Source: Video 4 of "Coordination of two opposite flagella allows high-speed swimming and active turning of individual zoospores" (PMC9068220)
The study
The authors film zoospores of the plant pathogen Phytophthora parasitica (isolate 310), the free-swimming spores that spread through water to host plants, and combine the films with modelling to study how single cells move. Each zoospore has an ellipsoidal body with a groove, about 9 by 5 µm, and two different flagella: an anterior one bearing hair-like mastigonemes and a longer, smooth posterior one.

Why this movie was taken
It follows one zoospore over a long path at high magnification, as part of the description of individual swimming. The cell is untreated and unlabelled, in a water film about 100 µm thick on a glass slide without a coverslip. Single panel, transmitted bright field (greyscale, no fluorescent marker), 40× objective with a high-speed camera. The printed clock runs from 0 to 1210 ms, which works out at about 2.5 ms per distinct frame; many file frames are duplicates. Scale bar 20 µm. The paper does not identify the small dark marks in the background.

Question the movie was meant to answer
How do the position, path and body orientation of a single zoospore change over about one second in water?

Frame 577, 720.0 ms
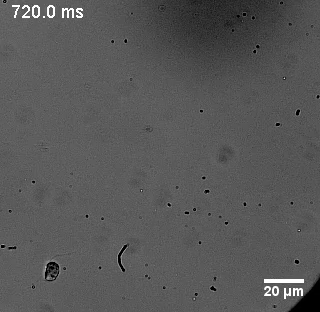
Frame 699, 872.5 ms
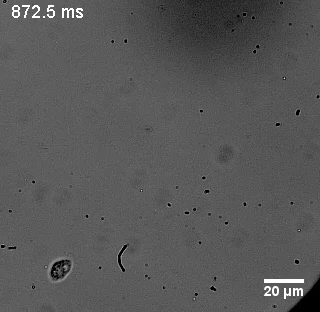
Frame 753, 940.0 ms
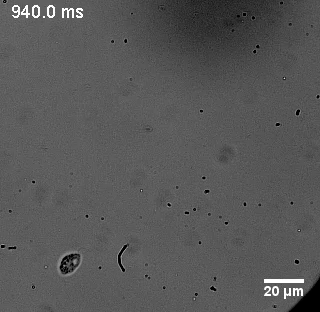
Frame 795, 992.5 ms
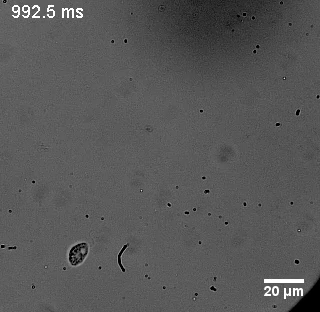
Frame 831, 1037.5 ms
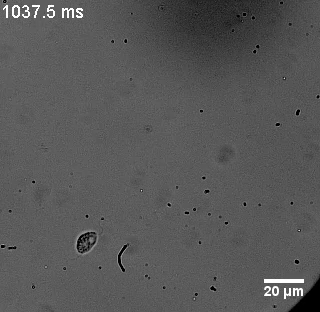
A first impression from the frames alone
After the turn the anterior flagellum regains its rhythm well before the cell regains its speed, so distance per beat is what recovers slowly. Seen in frames and measured in the notes: braking takes tens of ms, while recovery takes about 300 ms. Before the turn the cell covers about 3 µm per anterior beat (230 µm/s at about 74 per second). At about 900 ms it covers only 1 to 1.5 µm, at about 990 ms about 1.8 µm, at 1037 ms about 2.3 µm, and at the end about 2.8 µm. Inertia is negligible at this scale (established), so the lag must reflect thrust per beat or drag. Inference: a missing posterior push, a smaller anterior amplitude or wavelength at restart, or extra drag near a surface.

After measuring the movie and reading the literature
Zoospore regains its beat before its speed
In three of three filmed turns, the front flagellum of a swimming Phytophthora spore was back to about nine tenths of its usual beat rate while the cell still moved only about 0.9 to 1.3 µm per beat, well below what it covered before the turn and later on.

What is untested comes first. No movie here removes a flagellum or records depth, so the cause of the slow recovery is inferred. The counts are three turns in three cells.

The observation holds. In Video 4 the zoospore runs at 238 µm/s, brakes within tens of milliseconds, stops near 742 ms and regains 80% of its speed only at about 1045 ms. Its anterior flagellum beats at 74 Hz in the run, moving the cell about 3.2 µm per beat. During the turn the body yaws at about 35 Hz. From 900 ms a beat of 65 Hz exceeds a frame-shuffle null, 88% of normal, yet the cell moves only 1.1 µm per beat. Distance per beat is 1.9 µm at 970 ms, 2.55 at 1030 ms and 2.6-3.2 later. Before 900 ms the sine-wave beat cannot be measured.

The same order appears in both other turns. In Video 5 the rate is 68 Hz at 460 ms, over 90% of its pre-turn value, with 1.3 µm per beat against 1.7-2.1 before. In Video 6 it is 78.5 Hz at 200 ms, against 80 Hz before, with 0.9 µm per beat against 2.4. So rate leads distance per beat in three of three. Faster braking than recovery holds in only two of three.

In Video 4 the visible wave of the anterior flagellum grows from 3.5 to 10.6 µm ahead of the body while speed rises from about 50 to 125 µm/s. Speed then holds at 125 until the posterior flagellum reappears, and reaches about 200. The paper's force equation gives 136 µm/s without and 192-209 with the posterior. This second step is not general. In Video 5 distance per beat regains its pre-turn level before the posterior moves, and only the final burst coincides with it. In Video 6 speed is near 200 µm/s before the posterior is seen to swing back. Constant body length argues against diving; extra drag remains possible.

The source paper already reports the slow ramp and the order of events; its Fig. 2B shows speed only, and its kymograph figure covers straight swimming. Beat rate and distance per beat through recovery were not found. Its 110 Hz anterior beat after the turn appears in none of three cells here. The nearest other paper opened reports that speed recovers after tumbles, without flagellar detail in the passages read. This is a modest refinement of a known sequence.

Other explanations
1. Out-of-plane swimming hides true speed. For: bigger body image and brighter halo after the turn, so depth changed. Against: would need tilts of about 58-79 degrees, but projected length is constant. Main cause: 0.05.
2. Extra drag near a surface or from the rigid, sideways or forward-held posterior flagellum. For: depth changed; the posterior is held so in Videos 5 and 6, and the paper suggests it adds drag; drag relief rather than push would also fit the bursts. Against: in Video 4 body appearance is steady from 840-900 ms while speed quadruples. Not testable without depth. Sizeable part 0.3, main cause 0.1.
3. Smaller anterior amplitude at restart. Against: transverse width of anterior motion 5-6 µm at 890-1040 ms, 4-4.5 µm at the end (Video 4). Against this rejection: the run before the turn is edge-on, so no pre-turn comparison. 0.1.
4. The short reach is only the flagellum lying under the body or out of focus. Cannot be excluded, since the flagellum is faint until about 900 ms. 0.2.
5. Frequency alone. Against: from 900 to 1130 ms rate rises 65 to 72 Hz (11%) while speed rises 73 to 186 µm/s. 0.02.
6. Sampling or scale artefact. Against: no repeated frames, 400 frames/s or more, same pipeline gives 74 Hz in the run, as in the paper's Appendix 7. 0.02.

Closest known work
Nearest: PMC9068220 (source, opened): same turn sequence and slow speed ramp. Left as new: rate leading distance per beat (3 of 3 turns here), anterior wave reach growing with speed (1 cell measured), and the mismatch with 110 Hz (0 of 3).
PMC11554144 (opened by passages): four Phytophthora species; velocity plummets in tumbles and recovers to constant run velocity, with flagellar desynchronization; the passages read do not split recovery by flagellum or beat. Its S3 and S6 figures were not available.
PMC9198570 (opened by passages): bacterium Rhodobacter; on a stop the filament takes a short-wavelength, large-amplitude form and the driving helix reforms from the body outward on restart. Analogy only (rotary filament).
PMC7300311 and PMC11098555 (Chlamydomonas): abstracts in search results only.
Six searches found no paper on distance per beat after a zoospore turn; titles and abstracts only.

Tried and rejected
A general two-stage rule with the posterior driving the second half of recovery: narrowed, because Videos 5 and 6 gain most speed before it moves. Fast braking and slow recovery as a rule: 2 of 3 only. Foreshortening as cause: rejected. Anterior spectrum at face value gave 127-150 Hz; this is the second harmonic, checked with kymographs and yaw. Anterior amplitude against the pre-turn run: unusable, beat plane edge-on at 600-690 ms. Posterior motion area as onset clock in Video 4: unreliable before about 900 ms, so image strips were used. Video 6 anterior motion area failed, and its flagellar spectra at 280-320 and 360 ms stick at the 45 Hz search limit and are not used; yaw there gives 84-87 Hz except 20-22 Hz at 320-340 ms, and the off-cell signal is high from 300 ms, so the 85 Hz fit at 340 ms is weak too. Video 1 population test: frame interval too long.

